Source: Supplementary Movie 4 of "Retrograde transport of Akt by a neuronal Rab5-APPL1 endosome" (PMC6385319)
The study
The authors use fast live imaging and tracking to study how endosomes carrying the small GTPase Rab5, or its effector APPL1 (an adaptor that binds the kinase Akt), behave in axons of cultured mouse hippocampal neurons.

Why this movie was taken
It examines APPL1 together with a signaling cargo, the neurotrophin receptor TrkB. Embryonic mouse neurons were grown in a microfluidic chamber whose microgrooves separate axons from cell bodies, with BDNF in agarose on the far side to attract axons. Lentiviruses express mCherry-APPL1 (red) and GFP-TrkB (green); imaging was at day 15 in vitro. Both colors were recorded simultaneously on a spinning disc microscope. Left panel: merge; middle: APPL1 alone; right: TrkB alone (both in grayscale). The printed clock runs from 0 to about 2 min 28.6 s over 322 frames, about 0.46 s apart. Scale bar 10 µm. The frames do not mark which end of the view is toward the cell bodies.

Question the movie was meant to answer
How are APPL1 and TrkB distributed relative to each other in axons, and how do the labeled structures behave over time?

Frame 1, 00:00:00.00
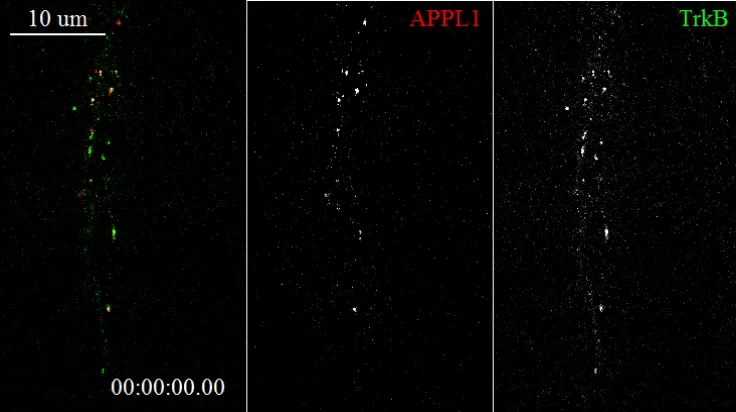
These axons, probably a small bundle in one microgroove, carry the BDNF receptor TrkB in membrane compartments that are too small to resolve and appear as spots. In other work, BDNF binding activates TrkB and drives its endocytosis. The receptor can keep signaling from endosomes, some of which dynein carries toward the cell body, while kinesins bring newly made receptor outward. APPL1 is a cytosolic adaptor that Rab5 recruits to early endosomes, where it can link receptors to Akt signaling. GFP-TrkB therefore reports receptor in any compartment, secretory or endocytic, whereas mCherry-APPL1 spots mark membranes that have recruited the adaptor. The movie asks whether receptor and adaptor share carriers, and whether those carriers stay put or travel.

At the start, the two proteins overlap only partly. Several compartments carry both, including some in the crowded stretch near one end of the view and an isolated one farther along. Others hold TrkB with little detectable APPL1, including some of the brightest receptor spots, and a few APPL1 spots have little TrkB. Faint TrkB between the spots outlines the axons, probably surface receptor or dim vesicles. One elongated TrkB structure with weak APPL1 could be a tubule, a moving carrier or unresolved neighbors. A single frame cannot reveal motion, and nothing here reports TrkB activation.

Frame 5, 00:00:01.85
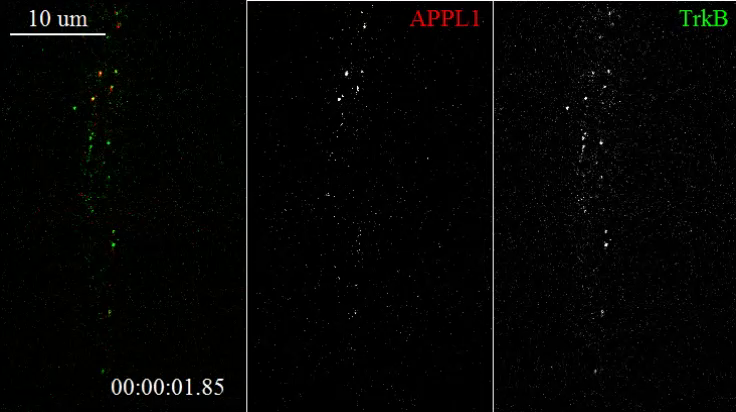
A TrkB carrier is travelling along an axon while most APPL1-bearing endosomes stay nearly in place. The elongated TrkB structure noted earlier now resolves into at least two compartments: a dim one stays behind, and the brighter one moves about 1.3 µm away from the crowded stretch, at roughly 0.7 µm/s. This steady run in one direction fits a microtubule motor. Without knowing the axon's orientation, I cannot assign it to kinesin or dynein. The carrier may have budded from the stationary compartment, or simply been passing it.

The weak APPL1 signal at the starting position does not clearly follow the moving receptor, so this carrier probably has little adaptor. The brightest APPL1 endosomes in the crowded stretch, several also holding TrkB, shift only a few tenths of a micrometre, as if tethered or paused. A bright, APPL1-poor TrkB spot beside them is also still, so lacking APPL1 does not guarantee movement. Dimming of fainter spots could be noise or focus rather than loss of adaptor.

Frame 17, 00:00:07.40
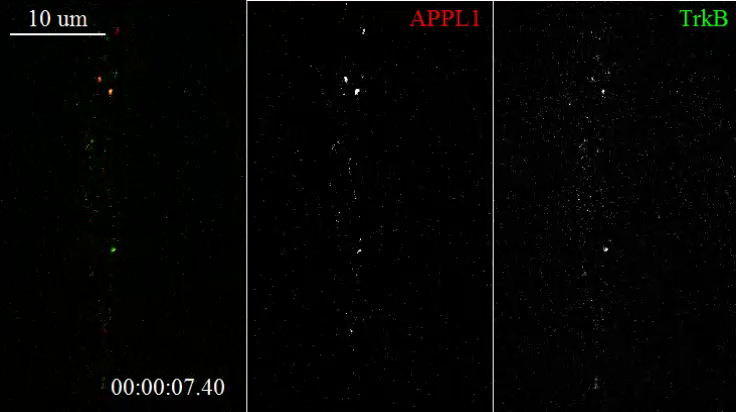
An APPL1 endosome is now travelling, so in these axons the adaptor is not confined to stationary compartments. It enters near the far end at about 3.7 s and moves steadily toward the crowded stretch, covering roughly 4 µm by 7.4 s. It starts near 2 µm/s and slows to about 0.8 µm/s, a motor-like run with little detectable TrkB, so APPL1 membranes can move without much labeled receptor.

The TrkB carrier ran the opposite way only until about 2.8 s, then stopped and has stayed put, probably tethered or with its motors disengaged or opposed. The dim compartment behind it vanished as it stopped, perhaps by catching up. Weak APPL1 now repeatedly coincides with the carrier, so my earlier "little adaptor" needs softening, though it may have stopped beside an APPL1 endosome.

The bright APPL1 endosomes in the crowded stretch still only creep. One brightens in both proteins, possibly through fusion or overlap, while general TrkB dimming probably reflects focus or bleaching.

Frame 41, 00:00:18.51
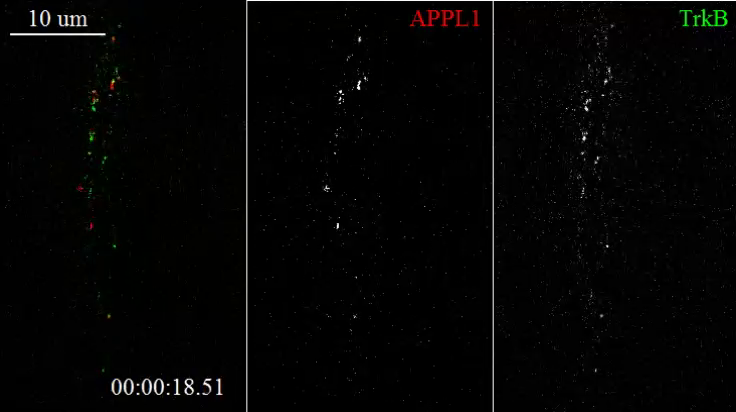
The APPL1 endosome seen entering earlier keeps travelling toward the crowded stretch, covering about 11 µm in 11 s. Its averaged speed stays near 1 µm/s, consistent with a processive microtubule motor, and it still carries little detectable TrkB. It dims around 16 to 17 s but reappears on the same line at the same pace, so its identity is fairly secure.

The APPL1 endosomes in the crowded stretch do more than creep. Between about 8 and 13 s, one moves 1.5–2 µm toward the far end while its neighbour shifts nearly 1 µm the opposite way. Opposite movements rule out drift and suggest short motor-driven steps between pauses.

The isolated TrkB carrier stays parked and loses its adaptor. Its APPL1 is steady until about 15 s, then drops below detection by 17.6 s, while TrkB at the same spot falls only by about a fifth. General dimming cannot explain that, so APPL1 was probably released, or a small APPL1 endosome left. Nearer the crowded stretch, a TrkB carrier with weak APPL1 runs about 2.7 µm inward from 13 s at roughly 0.45 µm/s. Several APPL1-poor TrkB compartments also become conspicuous late, and one may have crept inward.

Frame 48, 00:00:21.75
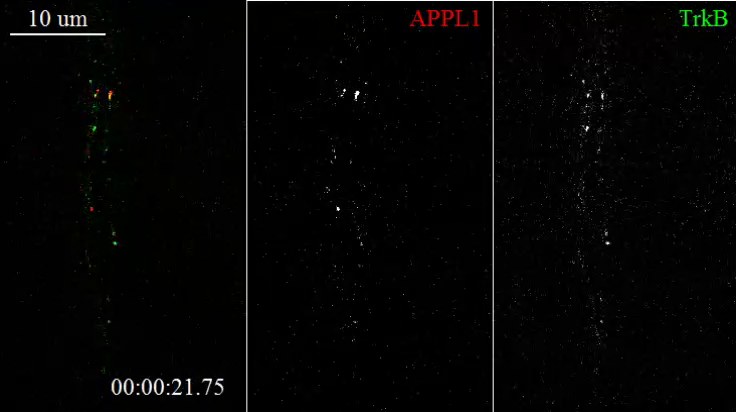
APPL1 and TrkB now travel together. In the crowded stretch, the brightest APPL1 endosome moves about 1 µm toward the far end, mostly after 19.4 s and at roughly 0.5 µm/s, and its TrkB signal shifts with it. Joint movement is stronger evidence for a shared endosome, or two linked ones, than overlap at rest. Its neighbour makes no comparable run, so this is a short motor-driven move rather than drift.

An APPL1-poor TrkB compartment farther along creeps about 1 µm the opposite way, mostly before 20.4 s, then nearly stops. This supports my earlier suspicion of inward creeping and shows again that receptor carriers can move without detectable adaptor.

The APPL1 endosome continuing from the far end advances another 1.8 µm, then pauses from about 20.8 s, still with little TrkB. The isolated TrkB carrier stays parked, mostly without detectable APPL1. From 20.4 s a dimmer TrkB spot lies about 1 µm from it, on the side toward the crowded stretch, and this one does carry APPL1. Two neighbouring receptor compartments therefore differ in adaptor in the same frames, which uneven focus would hardly produce. Late fading of other spots may be focus.

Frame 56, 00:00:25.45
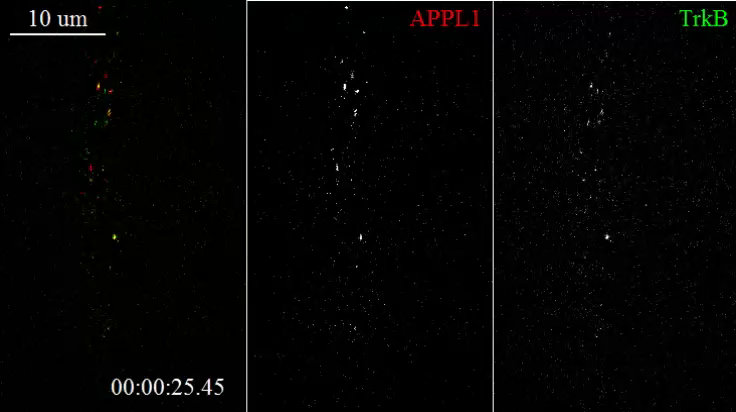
APPL1 endosomes now run both ways in this bundle. The one probably followed from the far end ends its pause and covers about 4 µm toward the crowded stretch, at just over 1 µm/s. Faint TrkB near it at times does not stay with it. Another APPL1 endosome with little TrkB enters the crowded stretch from its other side from about 23 s, at roughly 0.9 µm/s. Motors of both polarities could be active, if these axons share an orientation.

The brightest APPL1 endosome, which I described as a single shared carrier, resolves into two: an APPL1-rich, TrkB-poor compartment stays while one carrying both proteins moves 1.6 µm toward the far end. That could be fission or separation of linked endosomes. Its neighbour shifts about 1 µm the opposite way.

The isolated TrkB carrier moves about 0.6 µm toward the dimmer spot, which carried weak APPL1, and by 23.1 s they are one. APPL1 then coincides clearly with TrkB, suggesting docking or fusion, though fresh recruitment is possible.

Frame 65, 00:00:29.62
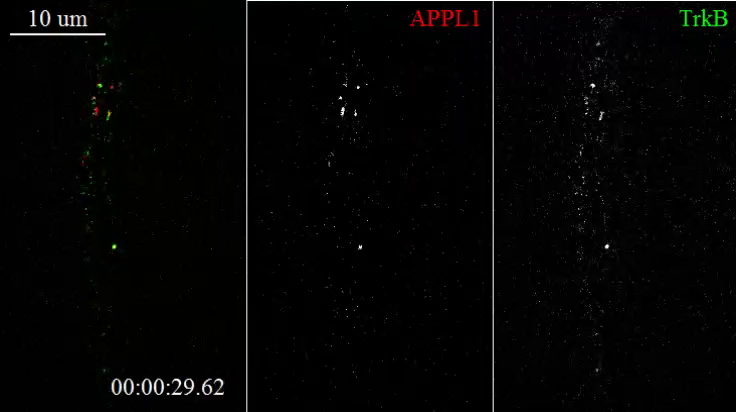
Receptor and adaptor carriers now seem to pass through the crowded stretch in opposite directions. An APPL1-rich, TrkB-poor endosome, probably the one that entered at about 23 s, moves nearly 4 µm toward the far end at about 0.9 µm/s. An APPL1-poor TrkB carrier appears to cover a similar distance the other way, meeting it near 28 s and continuing without joining. They may use separate tracks or axons, though spot identity is uncertain in this crowd.

The APPL1 endosome arriving from the far end runs another 1.4 µm, then stalls by 26.8 s where a TrkB compartment already sits. Their signals coincide until about 28.2 s, then both fade, so I cannot separate contact from overlap.

The isolated compartment moves about 1 µm toward the far end, mostly after 27.8 s at roughly 0.6 µm/s. APPL1 and TrkB shift together frame by frame, and APPL1 is at least as bright at the new position as at the old one. Such matched movement supports physical association over chance overlap.

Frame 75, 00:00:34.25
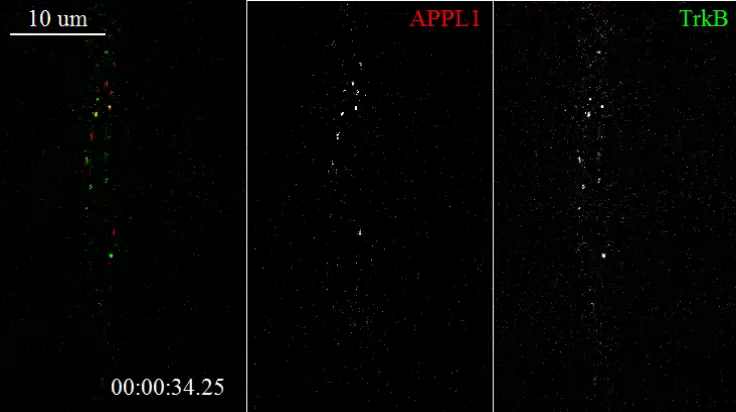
Receptor and adaptor are coming apart at the isolated compartment. TrkB moves about 1 µm further toward the far end, mostly before 32 s, then parks. APPL1 there weakens from about 31 s and is barely detectable after 33 s. At the same time a separate APPL1 spot with little TrkB lies just inward of the compartment and then recedes toward the crowded stretch, reaching over 2 µm away by 34.25 s. Because the adaptor spot sits beside the compartment as TrkB pulls outward, departure of an APPL1 endosome or fission is the likeliest reading, though the steps are dim and local release could add to it. My inference of stable association now looks too strong: contact may be transient.

In the crowded stretch, the APPL1-rich endosome continues about 2.6 µm toward the far end at roughly 0.6 µm/s, and a compartment carrying both proteins follows by about 1.6 µm. Their dual-labelled neighbour moves 0.9 µm the opposite way, mostly before 32 s, then stops, so cargo content does not dictate direction. The bright APPL1-poor TrkB carrier pauses until 30.5 s, then probably resumes away from the far end. Several TrkB compartments beyond the crowd stay parked.

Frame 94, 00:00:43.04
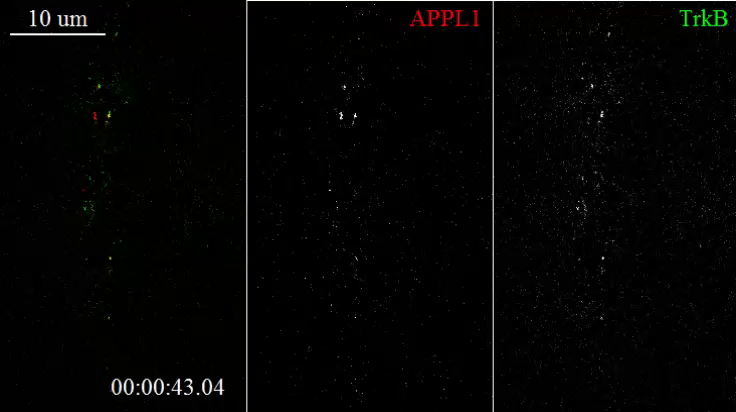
An APPL1-poor TrkB carrier makes a sustained run toward the far end, about 5 µm from just beyond the crowded stretch at a steady 0.7 µm/s. It leaves the place where the inward-running APPL1 endosome had stalled, and an APPL1 spot stays behind there, so overlap did not bind the two. It halts by 41.65 s where a dim TrkB spot already sat, so it may have docked. Smooth motion suggests one motor type dominating, and earlier TrkB traffic the other way shows receptor carriers are not restricted to one direction.

The APPL1 endosome that separated from the isolated compartment keeps moving toward the crowd, reaching about 6 µm from it by 37.5 s and then parking. APPL1 is nevertheless detectable again at the isolated compartment from 35.2 to 38 s, so that signal is not the departed endosome returning. Fresh recruitment, or adaptor that had dimmed but stayed, would explain it. APPL1 and TrkB shift about 0.5 µm outward together, then the compartment backs up and APPL1 fades by 38.4 s as TrkB also dims.

In the crowd, the APPL1-rich endosome reverses repeatedly within about 1.5 µm before heading away from the far end after 38.9 s. A dual-labelled endosome waits until about 39 s, then creeps 1 µm toward the far end.

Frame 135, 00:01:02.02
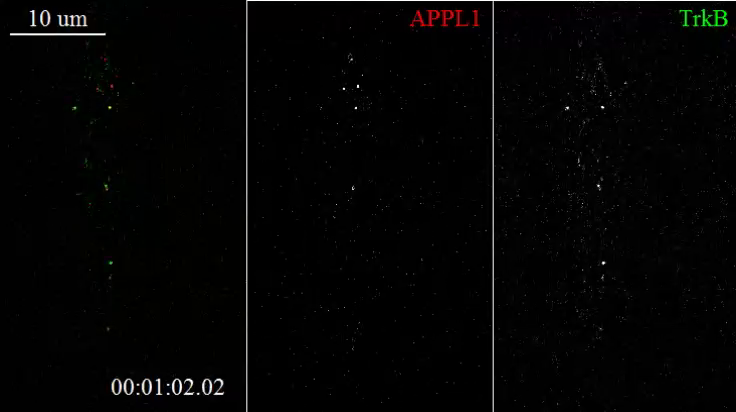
Endosomes meet in the crowded stretch and a dual-labelled compartment then travels on. By 46.3 s the APPL1-rich endosome has probably run about 2.3 µm away from the far end, while a dual-labelled one shifts nearly 1 µm to meet it, and they form one bright APPL1 and TrkB patch. The patch then moves about 3 µm toward the far end by 59.7 s, at roughly 0.2 µm/s with a pause near 50–52 s, both proteins moving together. A smaller APPL1 spot with little TrkB stays near the meeting place from about 48 s. Fusion or docking followed by fission fits this, though close overlap would look similar. The dual-labelled neighbour only oscillates within about 1 µm, consistent with tethering or opposing motors.

Farther along, a TrkB carrier covers about 2.5 µm toward the far end after 52.8 s, averaging roughly 0.3 µm/s. APPL1 coincides with it from about 57 s, so adaptor and receptor probably travel together, slowly.

The isolated TrkB compartment regains its adaptor. APPL1 is mostly undetectable there from 44 to 47 s, then clear from 47.7 to 55 s while both proteins shift about 0.8 µm inward. It is patchy until 58.8 s and mostly undetectable afterwards, while TrkB remains visible. Adaptor release, or departure of an attached endosome, is likely.

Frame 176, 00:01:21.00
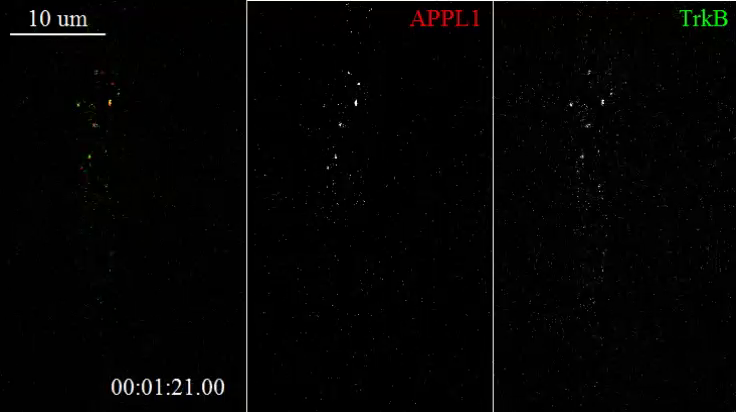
A receptor carrier now makes the fastest TrkB run so far. It leaves from near a compartment toward the far end that had earlier carried both proteins, and travels about 5 µm toward the isolated compartment at roughly 1.5 µm/s, from 1:15 to 1:18. It is elongated on the way, has no detectable APPL1, and halts nearly 2 µm short of the isolated compartment. One motor type probably dominates such a run.

Between the crowd and the isolated compartment, an APPL1-rich, TrkB-poor endosome runs about 4 µm outward at roughly 0.5 µm/s, stops from about 1:13 to 1:18, then reverses by about 1.2 µm. A dual-labelled one nearby moves about 0.9 µm toward the crowd by 1:21. Nearer the crowd, a TrkB compartment parked from about 1:11 to 1:18 shifts 0.8 µm inward while a separate APPL1 endosome moves outward, and their signals meet by 1:21. That could be docking or two membranes passing.

In the crowd, the dual-labelled neighbour wavers until 1:17.8, then steps 1 µm away from the far end as both signals strengthen. The slow carrier that had APPL1 advances another 1.3 µm by 1:14, losing steady APPL1 from about 1:05. The isolated TrkB compartment creeps about 1 µm inward with little APPL1, then fades by 1:21; it may have left focus.

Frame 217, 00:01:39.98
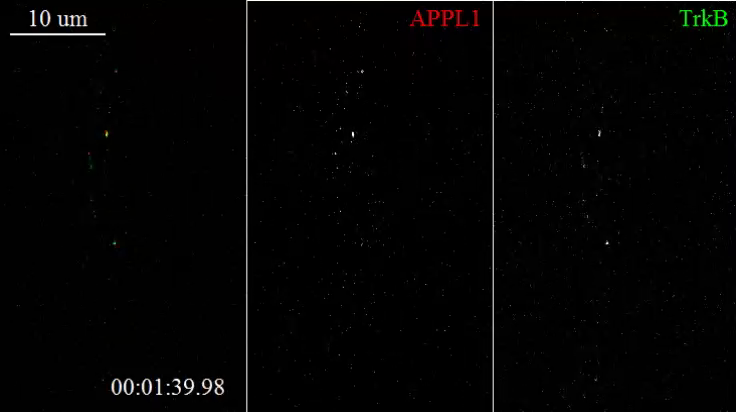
The dual-labelled endosome in the crowded stretch is now migrating slowly toward the far end with APPL1 and TrkB still together. It covers about 3 µm, creeping at 0.1–0.2 µm/s until 1:36.7 and then at about 0.3 µm/s. Such slow progress suggests tethering or opposing motors that briefly give way. In the neighbouring track, an APPL1-rich endosome moves quite differently. It runs about 4 µm into the crowd from 1:28.4 to 1:32 at roughly 1.1 µm/s, with weak TrkB at first, pauses alongside until 1:36, then probably runs back outward by over 3 µm at about 0.8 µm/s. The two come within 2 µm but do not join.

TrkB carriers also run inward. One with little APPL1 covers 5.5 µm at about 0.9 µm/s by 1:32.6. At the isolated compartment, TrkB forms a 3 µm streak extending inward at 1:30.7, which becomes a spot about 3 µm away by 1:31.6. A carrier, perhaps the one that had halted beside it, probably passed or separated from it at over 1 µm/s.

The isolated compartment itself is visible again by 1:23.8, briefly with clear APPL1, so its earlier fade was probably focus. Weak APPL1 coincides with it again from 1:33 to 1:38.6 as it shifts about 0.6 µm toward the crowd. TrkB falls across the whole field near 1:31, an imaging change that makes later absence of TrkB weaker evidence.

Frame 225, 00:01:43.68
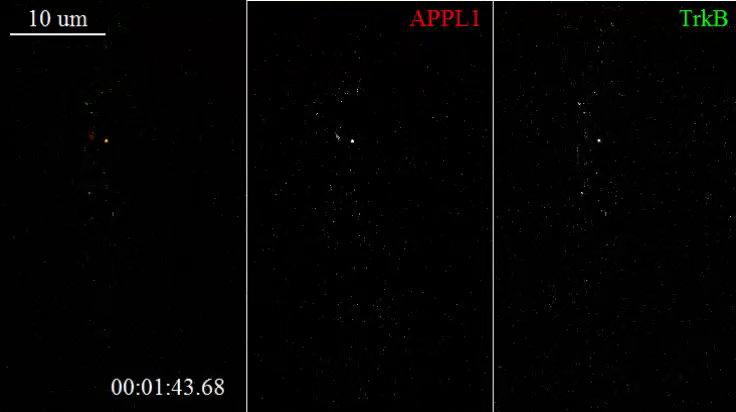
The dual-labelled endosome makes a short, faster burst toward the far end and then stops, as if a tether briefly released it or one motor set briefly won. It moves about 0.9 µm, mostly between 1:40.4 and 1:41.8 at roughly 0.6 µm/s, about twice its earlier pace. APPL1 looks double as it moves, and both proteins then settle into one compact spot by 1:43.2. Two linked endosomes drawing together, or a tubular one rounding up, would explain this; fusion is not shown. TrkB dims briefly beforehand while APPL1 persists, then recovers, so receptor loss is unlikely.

Alongside, an APPL1-rich, TrkB-poor endosome moves about 1.7 µm the opposite way. The two pass about 1.5 µm apart sideways, so they probably use separate tracks or axons.

The isolated TrkB compartment stays parked until 1:42.3, then is undetectable by 1:43.2. It reappeared after an earlier fade, so defocus is plausible, but a rapid departure is possible. An APPL1-poor TrkB spot becomes visible near the crowd and stays still.

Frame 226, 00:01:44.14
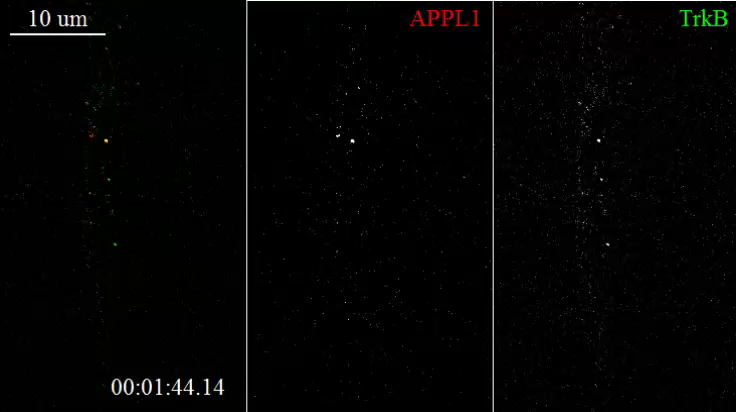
The dual-labelled endosome stays where its burst ended, with APPL1 and TrkB still coincident in one compact spot, so the stop has held for this further half-second. The APPL1-rich, TrkB-poor endosome beside it also moves no more than about 0.2 µm, too little to distinguish from jitter.

Farther toward the far end, two APPL1-poor TrkB compartments become distinct, about 4 and 11 µm from the dual-labelled endosome. TrkB brightens across the whole field in this frame, including outside the axons, so they were most likely present already and rose above the detection limit rather than arriving. The farther one sits exactly where the isolated TrkB compartment was last clear, at 1:42.8, so a rapid departure did not happen. Neither shows detectable APPL1, so receptor without much adaptor remains common, but one brightened frame cannot show new delivery or adaptor release.

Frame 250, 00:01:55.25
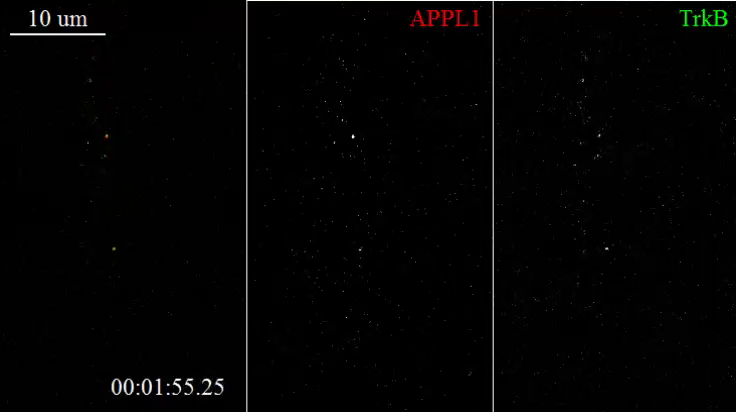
The isolated TrkB compartment has APPL1 with it again, but only briefly. Both proteins are dim after 1:46, then coincide clearly from 1:54.3 to 1:55.25, about 0.5 µm nearer the far end than the APPL1-poor spot seen at 1:44. Because TrkB and APPL1 brighten together, focus could contribute, so this alone does not show fresh adaptor recruitment. A faint TrkB spot about 2.5 µm inward at 1:53.4–1:53.9 is probably separate: the compartment is faintly visible at its own position just before and during that time, and the inward spot was never seen in between.

The dual-labelled endosome stays effectively tethered, creeping only about 0.5 µm back from the far end. Its TrkB nearly vanishes around 1:47.85 and recovers by 1:51.55 while APPL1 stays detectable, so lasting receptor loss is unlikely. An APPL1-poor TrkB compartment lies about 4 µm from it at 1:51–1:53 and about 2 µm away by 1:55.25, probably approaching, though neighbouring spots make its identity uncertain.

The APPL1-rich, TrkB-poor endosome alongside probably moves another 1.7 µm away from the far end by 1:49.7, then is lost.

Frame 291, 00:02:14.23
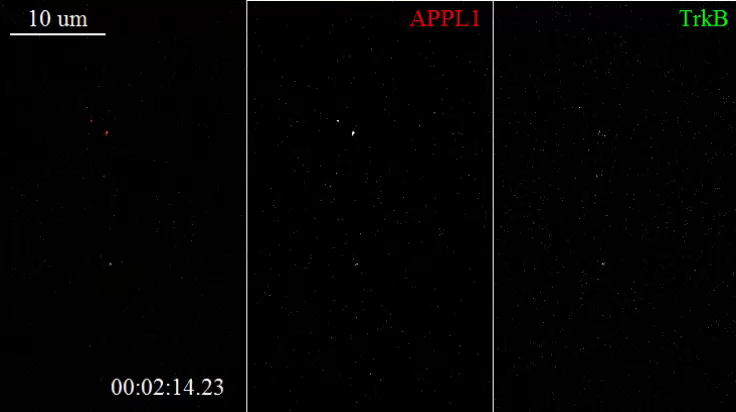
A receptor compartment appears to join the dual-labelled endosome in the crowded stretch, which then moves. The TrkB spot approaching from the far side closes to within 1 µm by 1:56.2 and is no longer separate by 1:56.6, while TrkB on the dual-labelled endosome roughly doubles by 1:59. Docking or fusion would explain this, although overlap is possible. From about 1:57 the endosome moves 1.2 µm away from the far end at roughly 0.35 µm/s, creeps on to a total of 1.7 µm by 2:07.75, then reverses by about 1.4 µm, fastest at first at roughly 0.3 µm/s. "Effectively tethered" was therefore too strong: opposing motors on a loosely tethered membrane fit better. Its TrkB drops out in single frames, such as 2:05, but returns within a second, so receptor is not lost.

The isolated compartment stays within about 0.5 µm until 2:05, then moves about 2 µm toward the far end, at about 0.3 µm/s before slowing after 2:11. APPL1 and TrkB brighten together as it starts and remain coincident through the move, so they probably share a membrane, whichever way the adaptor arrived.

In the neighbouring track, an APPL1-rich, TrkB-poor endosome probably travels 2–3 µm the opposite way, decelerating, so these movements are not drift.

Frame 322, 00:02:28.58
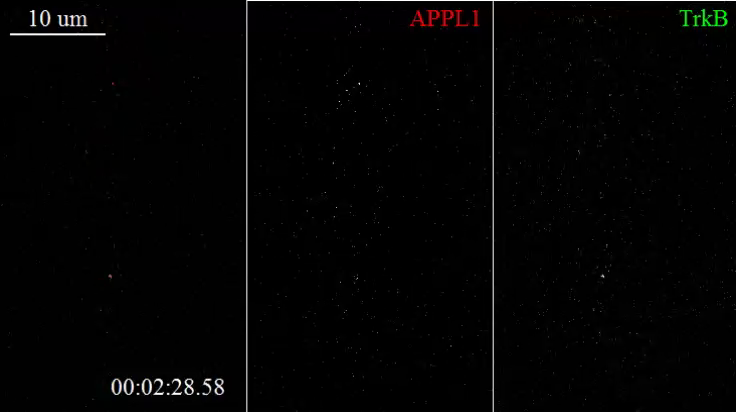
The isolated compartment continues toward the far end as a slow TrkB and APPL1 carrier, so the two proteins' association outlasts another stretch of transport. It pauses until about 2:16.5, then creeps about 1.3 µm, fastest near 2:22–2:24 at roughly 0.2 µm/s, and parks by 2:26. Intermittent motor engagement or tethering would explain this. Its TrkB nearly vanishes from 2:25 to 2:28 and returns by 2:28.6 while APPL1 mostly remains detectable, so lasting receptor loss is unlikely.

In the crowd, the dual-labelled endosome turns back by about 0.7 µm, mostly between 2:18.9 and 2:21.6, then holds still, supporting shuttling. Its TrkB is only intermittently detectable after 2:22, whereas APPL1 persists until 2:26.7, then fades without moving and is undetectable in the last frame. Fading in place fits focus or bleaching better than departure. An APPL1 endosome with little TrkB, distinct farther inward from 2:21.6, creeps about 0.7 µm away from the far end. Across the movie, sharing is therefore partial, and neither protein's presence dictates motion or direction.

